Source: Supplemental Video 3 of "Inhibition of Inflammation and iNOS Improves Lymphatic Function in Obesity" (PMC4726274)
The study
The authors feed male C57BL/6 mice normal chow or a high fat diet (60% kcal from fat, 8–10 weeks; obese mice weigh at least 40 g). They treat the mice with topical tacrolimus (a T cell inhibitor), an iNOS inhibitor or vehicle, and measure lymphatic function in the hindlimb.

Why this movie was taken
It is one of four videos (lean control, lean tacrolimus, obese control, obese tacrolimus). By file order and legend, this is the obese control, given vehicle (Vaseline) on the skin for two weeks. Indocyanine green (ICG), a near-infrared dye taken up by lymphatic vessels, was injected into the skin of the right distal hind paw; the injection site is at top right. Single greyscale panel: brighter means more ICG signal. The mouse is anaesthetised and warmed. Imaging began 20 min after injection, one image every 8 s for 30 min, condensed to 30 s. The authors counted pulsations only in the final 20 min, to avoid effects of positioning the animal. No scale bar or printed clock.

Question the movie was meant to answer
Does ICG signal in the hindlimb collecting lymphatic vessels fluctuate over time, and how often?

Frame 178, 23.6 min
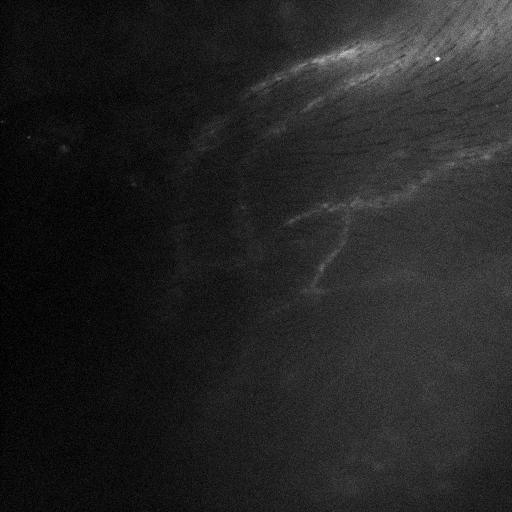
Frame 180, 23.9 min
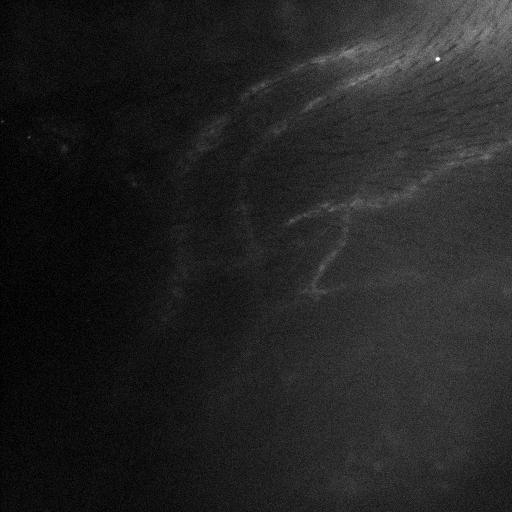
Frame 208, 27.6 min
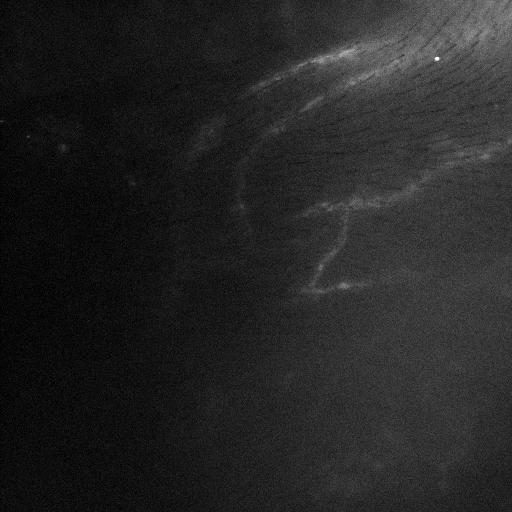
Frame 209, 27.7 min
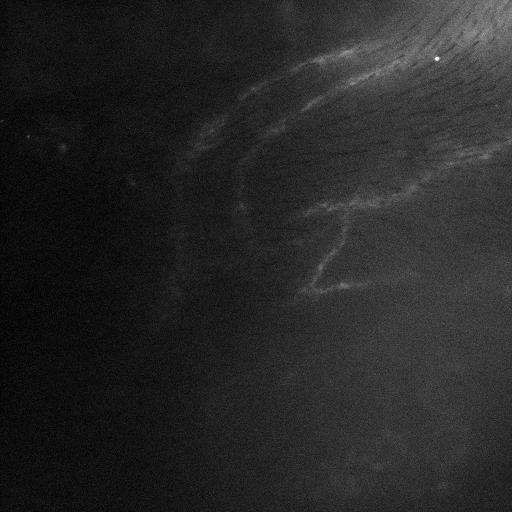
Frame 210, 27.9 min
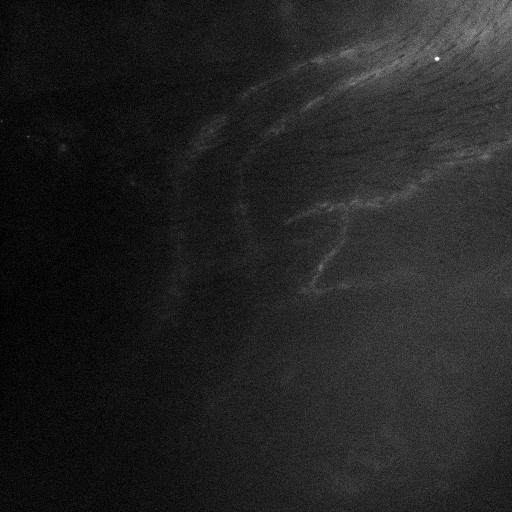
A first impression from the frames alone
A side strand is recruited in growing pulses that fill from the junction outward, possibly backward or collateral flow. Frames: the far end is only a small patch until about 22 min. A thin strand then lights up beside it at 22.3-22.4, 24.8, 26.1-26.5, 27.6 and 29.9 min. It is longer and brighter in later pulses, strongest at 29.9 min, and partly dims between them. It brightens first next to the junction. Its line turns back toward the paw side, and a very faint band lies along its course before 22 min. Knowledge: one-way valves should block reversed flow in collectors, while collaterals open when a main outlet is loaded or blocked. Inference: either lymph is pushed backward through incompetent or absent valves, or the strand is a forward outflow toward another basin that simply bends this way. Stepwise growth suggests dye is being ratcheted into a vessel that held little before. The background mentions neither reflux nor collateral filling.

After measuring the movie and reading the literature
Leg lymph side branch fills as neighbours empty
Late in a 30-minute recording of one obese mouse, a previously dark lymph strand bending back toward the paw lit up in six pulses, starting at its junction, and in all six the vessels beyond the junction went dark at about the same time; whether lymph was squeezed backward or diverted into another route could not be told.

First, what could not be tested: flow direction, valves and vessel wall movement. Images are 8 s apart, no particles are visible, and this is one mouse. One timing result also goes against the simplest reading: the strand's nearest part brightens slightly before the downstream vessels darken in 6 of 6 pulses.

What is seen is clear. A side branch of the fainter collector ends at a junction, from which a strand runs back toward the paw. It holds almost no dye until about 22 min, then lights up in six pulses. Contrast peaks at 10 to 38 grey levels against 1.6 ± 0.75 before, although the fifth pulse is weaker. Dye reaches about 35 px in the first two pulses and 54-60 px in the last four. The part next to the junction leads the middle part in 6 of 6. Motion and illumination do not explain it. The first reader's observation is therefore confirmed, except that reach grows in one main step.

Elsewhere, vessels beyond the junction darken in 6 of 6 pulses, in a mask made only from two earlier events. Random placement gives p = 7e-5, but a circular shift that keeps the regular spacing gives only p = 0.04. The link is weak outside these events: only 1 of 3 clear earlier dips has a strand flash, and 4 of 10 near-part peaks have no dip.

Three readings remain. Lymph may be displaced backward into a tributary during contraction (about 40%). It may be diverted forward into another route while the usual outlet closes (28%). Or a wave from upstream may load the strand and then the downstream vessels (25%). The side branch brightens in 3 of 6 pulses and is flat or dimmer in 3 of 6, so it does not decide between them.

Of four other movies that could be scored, none shows late recruitment. The other obese control opened moved too much. A lean control has a similar hooked strand, already full. Nothing can be claimed about obesity.

The source paper counts peaks; the passages read, Figs 3, 4 and 8, and the supplement's text show nothing on branch filling. The nearest opened paper saw neither dermal backflow nor rerouting on high-fat diet, and popliteal valves stayed competent on Western diet. Backflow and rerouting are known kinds; only this episode-locked pattern would be new. Decisive test: several frames per second with a second dye injected at the strand's paw-side end, then valve staining.

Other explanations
(1) Forward diversion, about 28%: the strand leads to another drainage route and takes flow while the usual outlet is closed. For: side branch and strand rise together (r = 0.75 at lag 0); the second upper collector also lights up after about 22 min, so routes are changing. Against: paw-side course; the band beyond the strand does not pulse with it (r = 0.05). (2) Upstream loading: a wave from the side branch fills the strand first and then reaches the downstream vessels, which contract. About 25%. For: near part leads the downstream darkening in 6 of 6; side branch rises in 3 of 6. Against: main collector signal is barely correlated with the strand (r = 0.2); side branch does not rise in 3 of 6. This also sends lymph into a paw-pointing strand, but without a downstream squeeze. (3) Entry from the paw-side end, about 5%. Against: near part first in 6 of 6; far band does not rise. (4) Artefact of motion, fold, hair or illumination, about 2%. Against: motion 0.3 px or less, local contrast, control line without the signal.

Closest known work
Nearest: PMC3979858 (passages opened), near-infrared imaging of hindlimb collectors on high-fat diet. It defines dermal backflow as retrograde dye flow from high pressure and valve deficiency and says neither dermal backflow nor collateral rerouting was observed after 17 weeks. Same limb and method, similar diet. Left as new: pulsed, junction-first filling of one previously dark strand within minutes, in step with darkening beyond the junction (6 of 6 pulses, one mouse). PMC8931217 (opened): Western diet made mesenteric but not popliteal valves leak in isolated vessels, which speaks against a diet-caused popliteal valve defect; it did not test tributary junctions in the living limb. PMC5935665 (opened): mouse hindlimb drainage map and reopened routes within 60 days of node removal; not pulses within minutes. PMC3744037 (opened): a second parallel rat-tail vessel lights later and usually more gradually. Search results only, not opened: PMC4149501 and PMC8668128 (rerouting after node removal or flow blockage), PMC6650476 (model; valves open at rest can allow some backflow).

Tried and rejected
Motion and whole-field brightening as cause. Paw-side entry. Anatomy special to obesity: a hooked strand exists in a lean movie. Steady pulse-by-pulse growth: the fifth pulse is weaker and reach grows mainly in one step. A side branch that never empties into the strand: holds in only 3 of 6 pulses, withdrawn from my first report. Downstream squeeze as the proven trigger: near part leads in 6 of 6, withdrawn. Synchrony with a further vessel to the left (r = -0.16, p = 0.17) and with the control line: not significant. The short extension of the main collector (r = -0.52) shows no dip at 197 or 217, so it takes part in only 4 of 6. A first network mask of 275 px gave 4 of 6 (p = 0.013); the wider mask from frames 13 and 28 gave 6 of 6. The traced vessel in a check was placed on the mean map of the six events, so a check is the fairer test. Pre-150 coupling falls from -0.46 to -0.35 without frame 28.

